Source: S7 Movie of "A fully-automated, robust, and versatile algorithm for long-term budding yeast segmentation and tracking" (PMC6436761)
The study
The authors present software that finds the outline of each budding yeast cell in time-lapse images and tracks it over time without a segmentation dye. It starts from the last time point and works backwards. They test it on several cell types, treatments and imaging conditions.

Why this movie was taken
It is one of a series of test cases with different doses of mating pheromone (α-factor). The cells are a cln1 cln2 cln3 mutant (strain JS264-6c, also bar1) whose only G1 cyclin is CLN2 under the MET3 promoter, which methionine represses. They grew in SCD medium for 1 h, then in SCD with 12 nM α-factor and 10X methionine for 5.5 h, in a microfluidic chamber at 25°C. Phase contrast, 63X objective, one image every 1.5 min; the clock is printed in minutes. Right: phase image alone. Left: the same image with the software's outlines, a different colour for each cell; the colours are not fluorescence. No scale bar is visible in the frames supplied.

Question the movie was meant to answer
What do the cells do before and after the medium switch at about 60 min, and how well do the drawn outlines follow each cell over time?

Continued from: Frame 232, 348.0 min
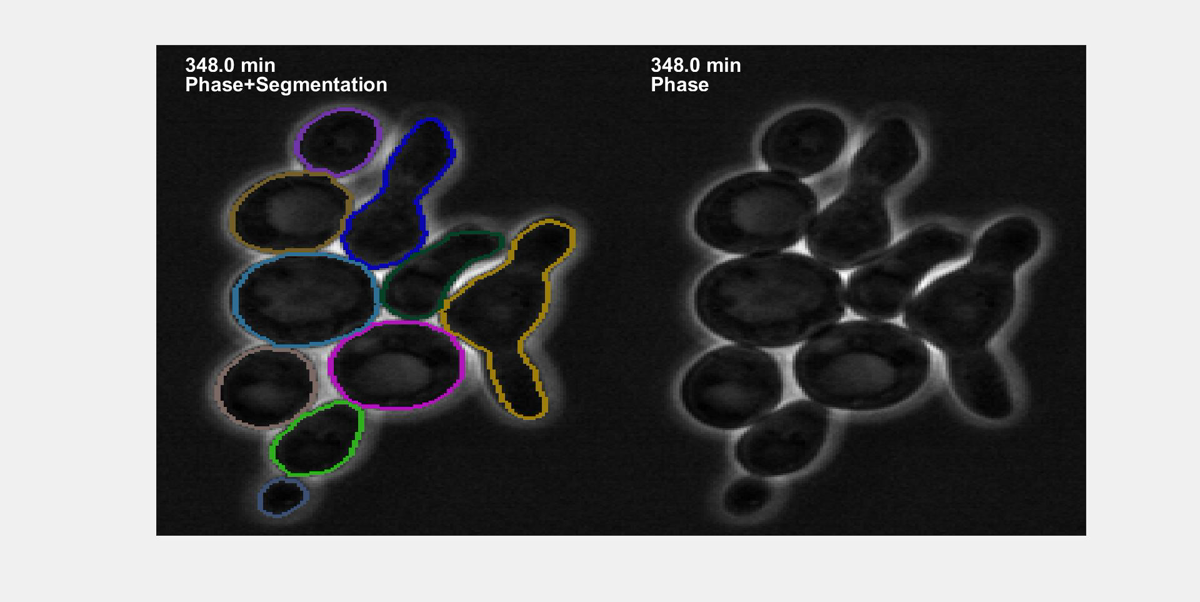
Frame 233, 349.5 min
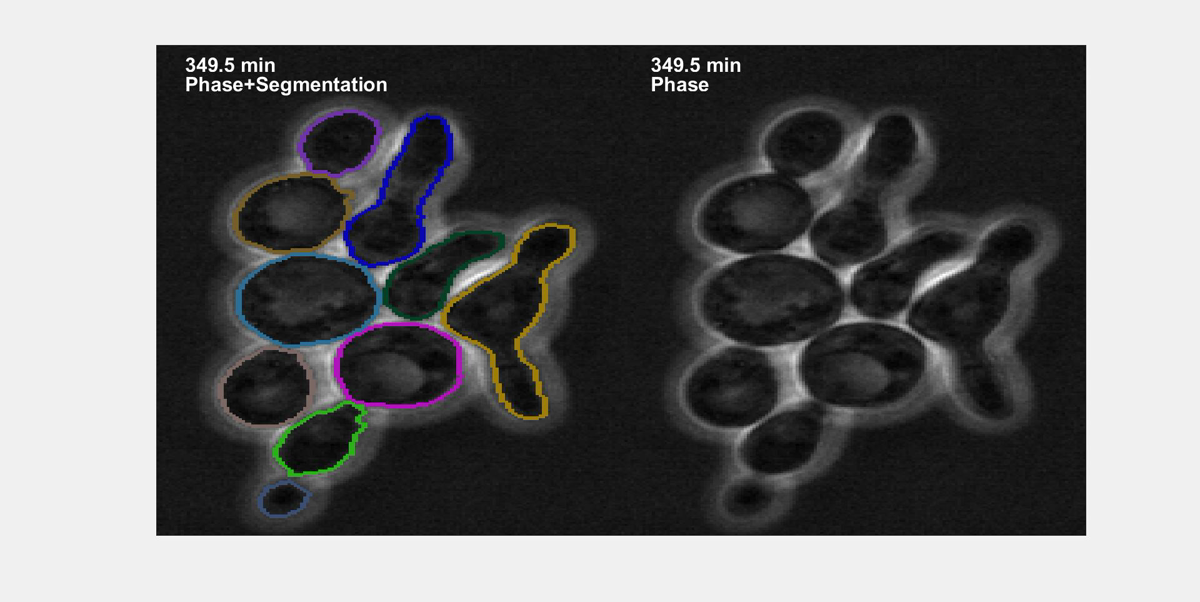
The colony shows no clear biological change in these 1.5 minutes: the escaped cells keep their buds, the projecting cells stay polarised, and no new bud appears. Every cell looks slightly slimmer inside a wider halo, while internal structure sharpens, especially the pale, probably vacuolar region in the smaller cell's daughter. Such a simultaneous change across budded and projecting cells fits a focus shift better than shrinkage or a shared response.

The same shift probably explains the slimmer second projection on the smaller original cell and the paler waist below the first-born daughter's knob. That pale waist is not evidence of septation, so whether the knob is a tip bud or a projection remains open. The newest bud also shows no reliable growth.

Tracking keeps every cell's identity, but the outlines gain a spur on the larger cell's second daughter and a ragged corner on the newest escapee, both near neighbours. The cells themselves remain smooth there, so these are tracing errors, not new growth sites.

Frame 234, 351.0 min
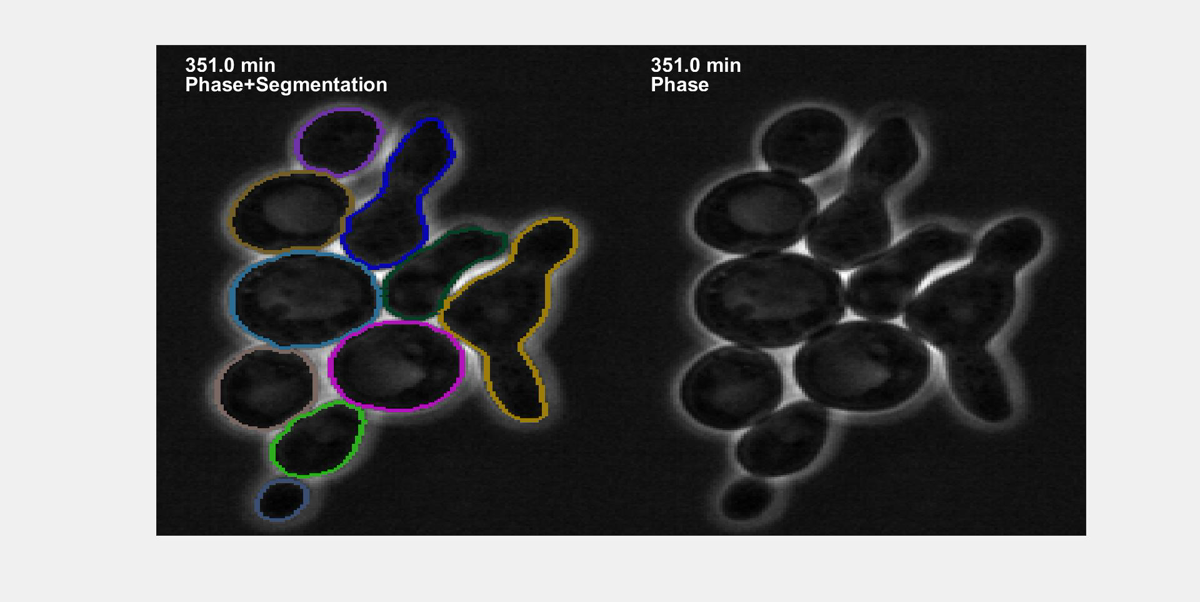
The colony again shows no clear change of state: about 290 min after the switch it still has ten tracked bodies, the escaped cells keep their buds, and the projecting cells stay polarised. Every cell looks fuller within a narrower halo, reversing the slimming of 1.5 minutes earlier. Growth or osmotic swelling would be unlikely to undo that change so quickly in budded and projecting cells alike, so the reversal strengthens the focus-shift reading.

The waist below the first-born daughter's knob is dark and continuous again, confirming that its brief paleness was not septation. This does not decide between projection and tip bud, because phase contrast cannot show whether a septin ring or a nucleus occupies the neck. The smaller original cell's second projection also regains its thickness. The newest bud probably kept growing through the focus shift: its outlined area is about a sixth larger than at 348 min, while the other bodies differ by no more than about 8%, although focus blurs the exact gain.

Tracking keeps all identities. The spur and ragged corner vanish from the outlines, as expected of tracing errors, although the central cell's dim tip is still drawn too sharply.

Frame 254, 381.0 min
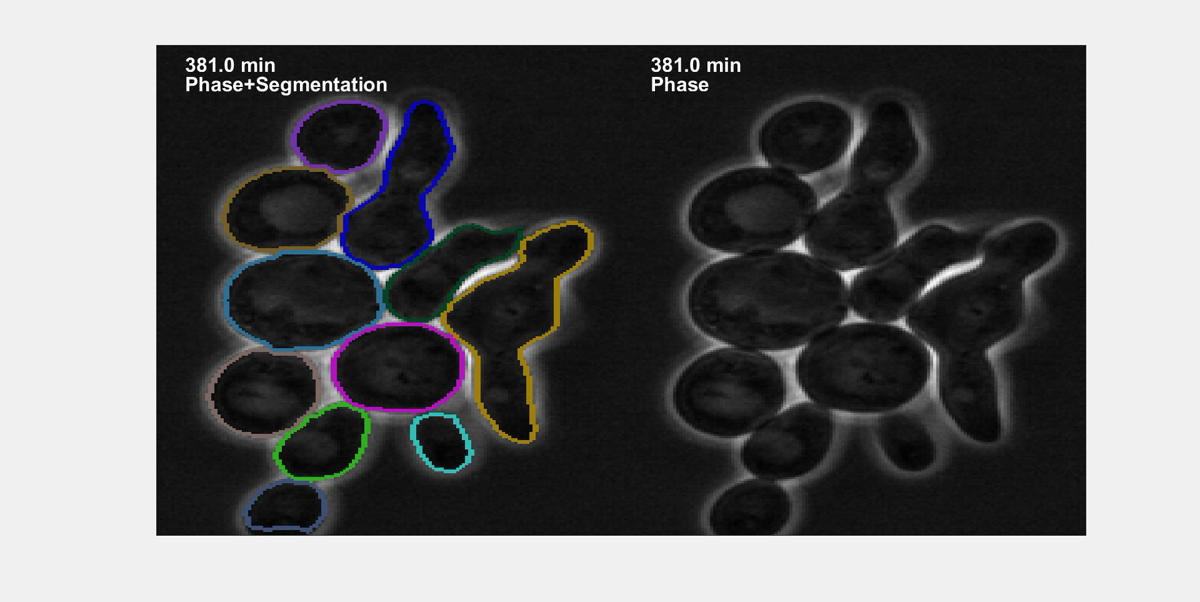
An escaped cell has passed Start a second time: the smaller cell's daughter most likely carries a new bud about five hours after the switch. A faint body appears beside its lower flank by 361.5 min and grows into an oval about half its length. It rebuds roughly 110 min after its first bud, against 50 min or slightly more in the larger cell before the switch, so Cln2 probably reaches threshold slowly under partial repression and pheromone. Unusually, its own daughter budded for the first time about 30 min earlier. That daughter's bud has swelled to about four-fifths of its parent's length.

The smaller original cell opens a third growth site. A faint, out-of-focus bulge rises from its outer flank, between its two projections, from about 365 min and is clear by 381 min. It is either another projection or a bud emerging out of the focal plane. The same cell lengthens its second projection clearly and its first lobe modestly, so growth at one site does not exclude growth at others. The first-born daughter's knob extends and tapers, favouring a projection over a tip bud, and the central cell's curved tip lies against the first lobe.

The new bud is first seen out of focus and its outline starts too small; the previous bud is cropped by the image edge, and the smaller original cell's outline turns angular where it runs inside the new bulge.

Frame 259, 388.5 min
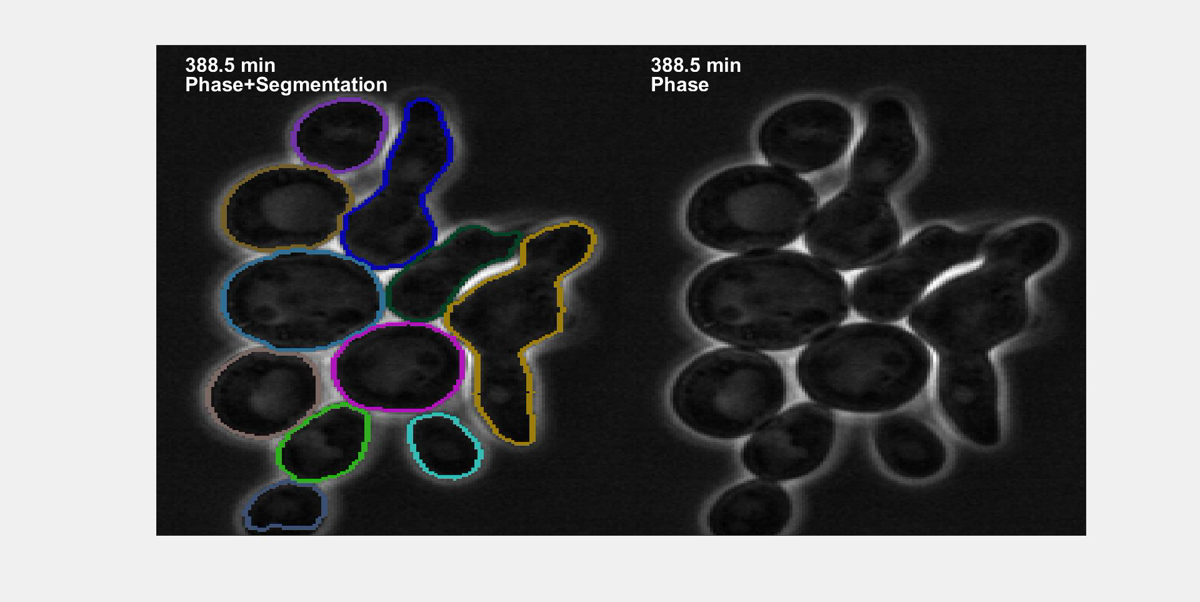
The smaller cell's daughter keeps directing growth into its second bud, supporting a real second passage through Start. The bud becomes a fuller, clearly bounded oval, reaching about 60% of its parent's length, while the parent's size holds steady. Part of this apparent growth is probably better focus and a less tight early outline, so seven minutes cannot give a reliable rate.

Inside the parent, dark bodies gather near the centre and then reappear off-centre within a few minutes, much faster than the cell grows. They could be granules tumbling in the vacuole or lipid droplets crossing the focal plane; unlabelled phase contrast cannot identify them or link them to bud growth.

The smaller original cell keeps enlarging the bulge on its outer flank, which stands farther out in successive frames while the nearby halo shifts much less. Steady local growth fits active secretion at a third site, but its blurred edge cannot show a neck, so a third projection and a late bud both remain possible; a bud would make this the first projecting cell to escape. The other projections advance barely above tracing error. Identities hold, but that cell's outline is jagged at the bulge and leaves it out, and the bud at the image edge remains cropped.

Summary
In these yeast, MET3-driven CLN2 takes cells through Start, while α-factor signalling can oppose Start and direct growth into mating projections. With CLN2 on, the two original cells budded, and new buds followed by 28.5 and 54 min. After the switch at about 60 min, cells finished cycles already under way. The last early bud, distinct by 76.5 min, probably came from a parent committed before the switch or using leftover Cln2. Six cells then enlarged without budding until about 230 min.

Their fates split. Three cells formed projections between about 165 and 208 min and kept extending them, with no certain budding. Three oval cells instead escaped, with buds by 232.5, 250.5 and 286.5 min. A cell born after the switch budded by 328.5 min, and the smaller cell's daughter rebudded by 361.5 min, leaving eleven tracked bodies at 388.5 min. From about 365 min the smaller original cell also raised a third, out-of-focus outgrowth on its flank, untracked as a separate body. Residual Cln2 and uneven pheromone signalling probably explain the split, but neither was measured.

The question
The movie answers what the cells do clearly, and why only partly. They bud before the switch (1.5–54 min), finish committed cycles and pause (to 159 min), then project (from about 165 min) or resume budding (from 232.5 min). On its own it cannot separate the two treatments. In the companion movie of this mutant whose caption names no pheromone (S3), budding also stops after about 90 min and resumes near 237 min, so the pause and late escape may not need α-factor. Its caption does not mention methionine, so it is not a confirmed methionine-only control.

Tracking is answered clearly by eye for this colony: identities hold throughout, including bent projections (292.5 min). Outlines are weaker on small new buds, dim tips and crowded contacts. The 349.5 min frame shows a false spur and ragged corner, which vanish by 351 min; at 388.5 min one outline leaves out the new flank outgrowth and the edge bud is cropped. No manual ground truth is shown, so accuracy is not quantified.

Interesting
1. Neighbours in the same medium split between projecting and budding. Cells may differ in Far1, receptor signalling or residual Cln2. The 6 nM companion movie (S5) is also mixed: one cluster projects throughout, while cells of another swell and a few bud. At 9 nM (S6) most cells elongate and almost none bud late, so escape does not simply fall with dose. The split is clear, its cause unknown, and six cells are few. Imaging tagged Far1 and Cln2 with a pheromone reporter, and following methionine-only controls, would test this.

2. The smaller original cell grows a second projection opposite its first, from about 246 min (292.5 and 388.5 min frames), and a third outgrowth between them from about 365 min. Its polarity site may relocate when an unchanging dose yields no partner. In bar1Δ cells in a gradient, second projections were common above 50 nM, and 5–40 nM gave broad, bending ones (PMC2586657), so repeated outgrowth at 12 nM is unexpected. I am confident of the outgrowths, less so of the mechanism, because the first lobe later grew too and the third could be a bud. Imaging Cdc42-GTP or Bem1 with a septin marker across doses, in isolated cells, would test relocation and crowding.

3. A small post-switch-born cell budded within about 80 min of its own appearance, whereas its mother took roughly 110 min to rebud, and the smaller original cell, as large as its daughter when she escaped, projected instead. Escape may be inherited rather than set by size. I hold this tentatively, from one lineage. Nuclear Whi5 and Cln2 measured across many mother–daughter pairs would test it.

